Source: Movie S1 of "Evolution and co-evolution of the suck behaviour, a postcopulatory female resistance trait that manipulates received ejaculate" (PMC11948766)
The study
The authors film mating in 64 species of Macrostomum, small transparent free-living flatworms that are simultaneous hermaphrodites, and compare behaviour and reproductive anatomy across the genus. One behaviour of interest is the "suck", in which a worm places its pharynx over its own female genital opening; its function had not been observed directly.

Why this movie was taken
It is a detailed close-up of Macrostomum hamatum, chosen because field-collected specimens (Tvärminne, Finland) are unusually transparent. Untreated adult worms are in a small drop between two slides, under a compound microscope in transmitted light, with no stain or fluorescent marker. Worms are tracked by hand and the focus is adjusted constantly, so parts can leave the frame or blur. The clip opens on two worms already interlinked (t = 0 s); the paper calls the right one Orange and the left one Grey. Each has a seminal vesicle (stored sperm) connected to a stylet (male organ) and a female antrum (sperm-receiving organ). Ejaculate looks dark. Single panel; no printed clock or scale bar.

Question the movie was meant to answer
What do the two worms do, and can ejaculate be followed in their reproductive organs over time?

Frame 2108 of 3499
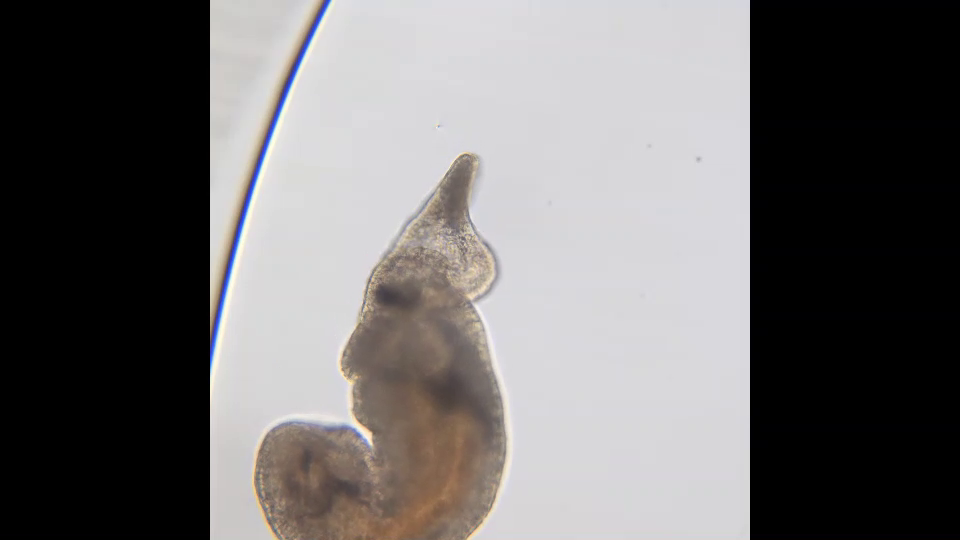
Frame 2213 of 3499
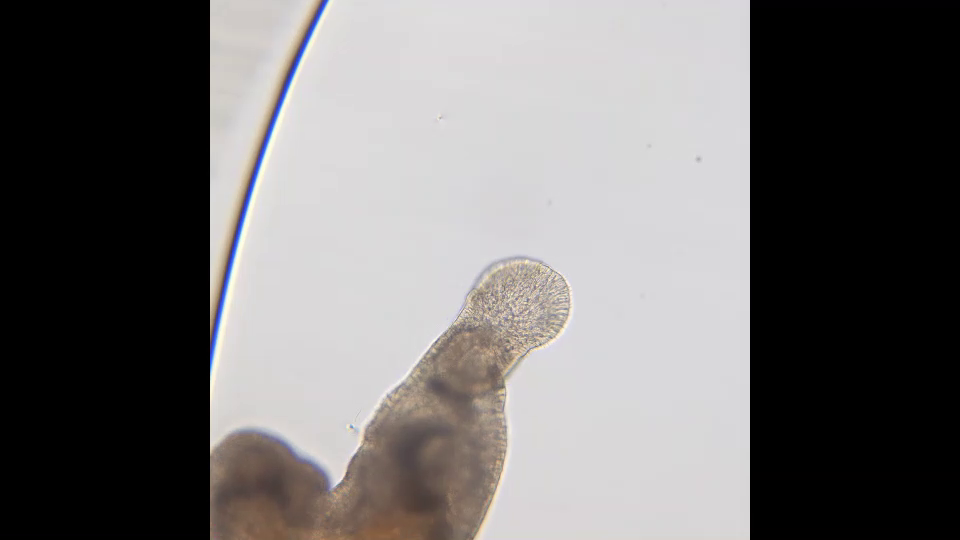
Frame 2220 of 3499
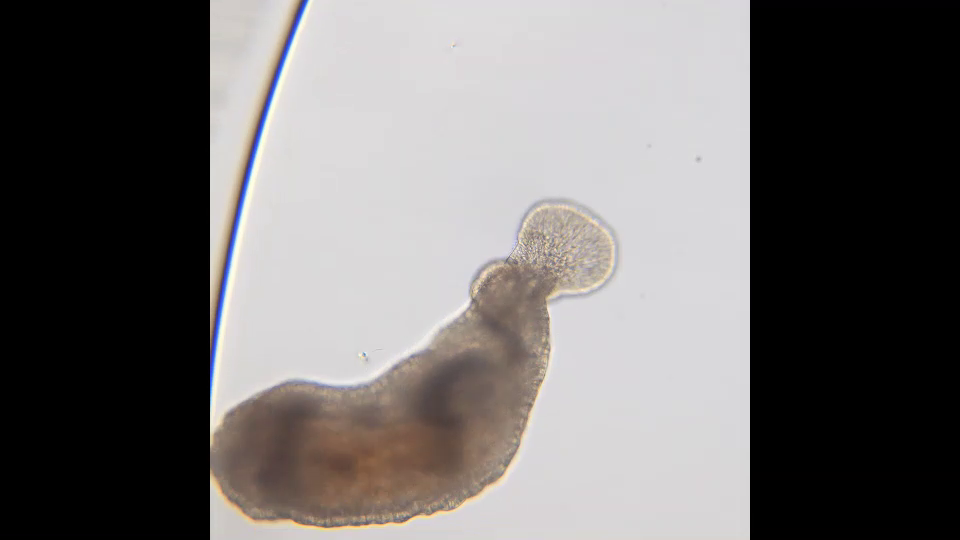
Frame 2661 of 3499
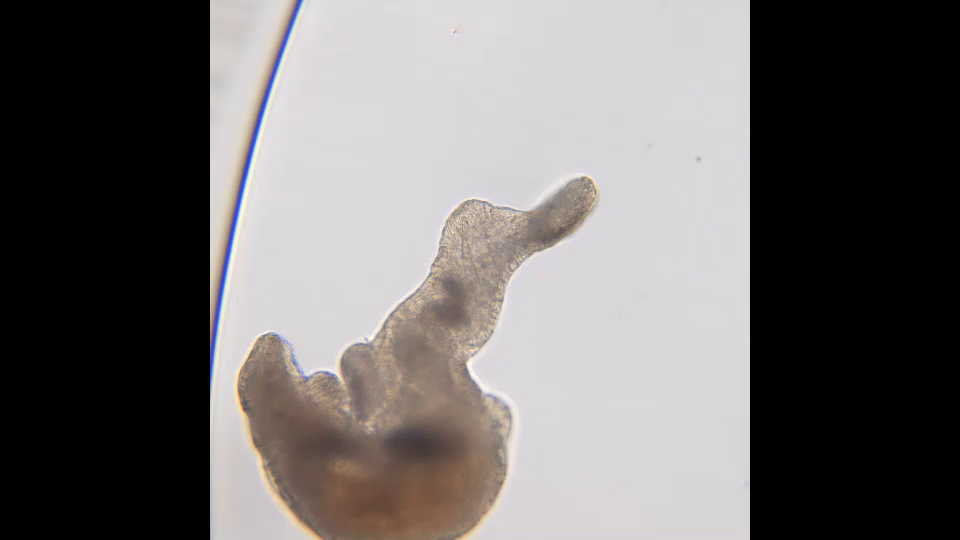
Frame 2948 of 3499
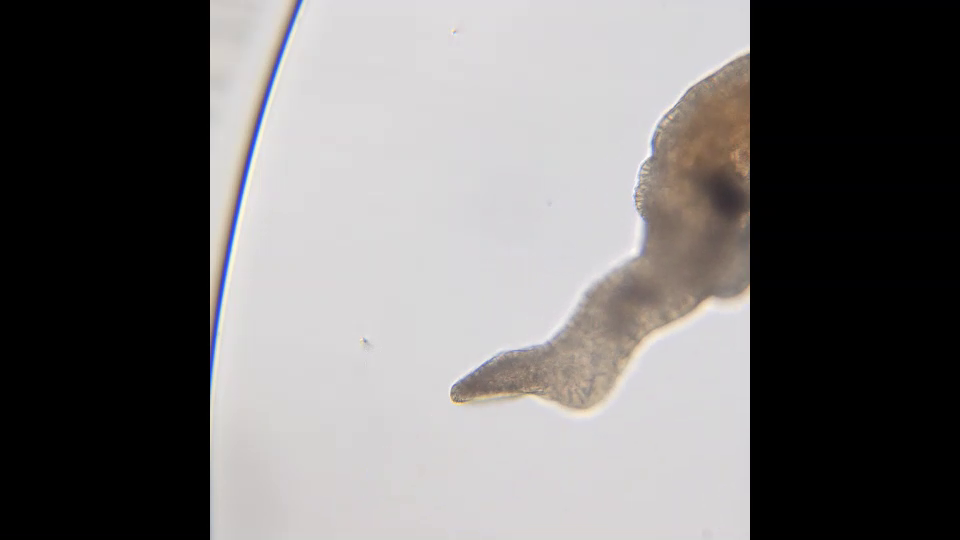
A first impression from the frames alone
Dark content becomes concentrated on the mouth-facing side of the chamber during the suck and some remains afterwards. Seen: the bulge is fairly evenly grey with a faint rim at 2396. By 2595 and 2661 it contains a distinct dark streak, and at 2695 dark material lies along its outer margin facing the mouth. Inference: muscle squeezing or suction may draw ejaculate toward the opening. The residue would then mean removal is partial, leaving sperm in storage. A folded chamber wall or a focus change could give the same streak.

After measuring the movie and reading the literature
Dark layer beside mouth during flatworm suck
In one flatworm filmed sucking at its own female opening, dark material in the pushed-out sperm chamber shifted toward the mouth side before close contact, and a dark layer was still visible there afterwards, but the film cannot tell leftover sperm from the chamber's own thick wall.

The decisive test, labelled sperm or sections through a suck, cannot be run on this movie, so what the dark layer is made of remains untested. The sample is one suck by Grey, with one by Orange for comparison.

Grey pushes out its female antrum as a round bulge, bends its head over it and sucks. The first reader saw dark content gather on the mouth-facing side and partly remain. The layer is there. The outer part of the bulge is no darker than the inner part in 4 of 4 frames at 2335-2365, and darker by 0.096-0.119 absorbance units in all 15 measured frames from 2551 to 2743, 9 of them after the head has separated. A test that searches all free directions agrees up to 2749. Frames of similar sharpness differ, so defocus alone does not explain it.

The reader's timing needs correcting. A central dark patch at 2365-2377 had already spread outward by 2389-2401, with granules outside, before close contact at about 2407-2431. Suction cannot have begun the shift; pressure from eversion is a likelier cause, by inference. Contrast rose further during contact, so suction may have added to it. This order was seen in 1 of 2 sucks: Orange's dark disc was still central when contact began.

Persistence is less certain. Both measures fall at 2761-2803, when the bulge turns and focus moves. In my first version I called this fading by rounding. The pictures show a dark layer still under the wall to 2815, and outline irregularity shows no clear rounding, so I withdraw that. Against a lasting residue, Orange's band did fade on release, and Grey's mean absorbance rose slightly instead of falling. Orange's fell clearly, so the measure can detect clearing, but shape change prevents a conclusion about how much Grey removed.

I put residual ejaculate at about 50%, thick antrum wall or collapsed lumen seen edge-on at about 40%, and optics alone at about 10%. Fig. 1B draws a thickened wall for reciprocally mating species, which keeps the wall reading alive.

The nearest paper is the source. It reports ejection of sperm before contact, movement to the pharynx in Orange, incomplete removal and sperm sticking out, and plots a small remaining ejaculate area. Sperm anchored in the antrum is already described in M. lignano. What is left is a measured layer in one worm, of unknown identity.

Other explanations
(a) Thick antrum wall or collapsed lumen, flattened and seen edge-on, about 40%. For: Fig. 1B draws a thickened wall for reciprocally mating species; Orange's band fades on release; contrast changes with turning and focus. Against: a dark patch moves through the interior first; outline irregularity (radius CV 0.14-0.25 after separation) shows no clear rounding as contrast drops, so the shape argument of my first version is not supported.
(b) Optics alone, about 10%. For: overall rho -0.70. Against: frames of similar sharpness differ; no relation from 2551 on.
(c) Head overlap: possible for some of 2431-2671; excluded at 2683-2743, with clear background beside the wall.

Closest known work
PMC11948766 (source, opened): nearest. Same event; reports ejaculate moving to the pharynx (Orange), ejection before contact, incomplete removal and residual sperm. Left as new: only a measured mouth-side layer in 1 worm, of unknown identity.
PMC7857279 (opened, passages): M. lignano sperm anchored in the antrum epithelium, with bristles that may resist removal; no imaging of contents during a suck in those passages.
PMC4107727 (opened for "suck", found only in references): GFP sperm, a possible test method.
PMC3029721: tried, not in the open collection.
PMC6953679: search hit, not opened.

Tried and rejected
My first conclusion, that the band fades within a second as the bulge rounds up: withdrawn, because my fixed axis missed a layer still visible at 2761-2815 and outline irregularity shows no clear rounding. The direction-free test is itself noisy after 2755. Pure defocus as the full cause: rejected. Head overlap as the full cause: rejected for 2683-2743. Mean absorbance as a sign of clearing: detected in Orange (0.296 at 829 to 0.187 at 883 and 0.188 at 1033), not in Grey; shape change and material outside the strip prevent a conclusion about removal. Dark ring in Grey before and after the suck: inconclusive because view and focus differ.

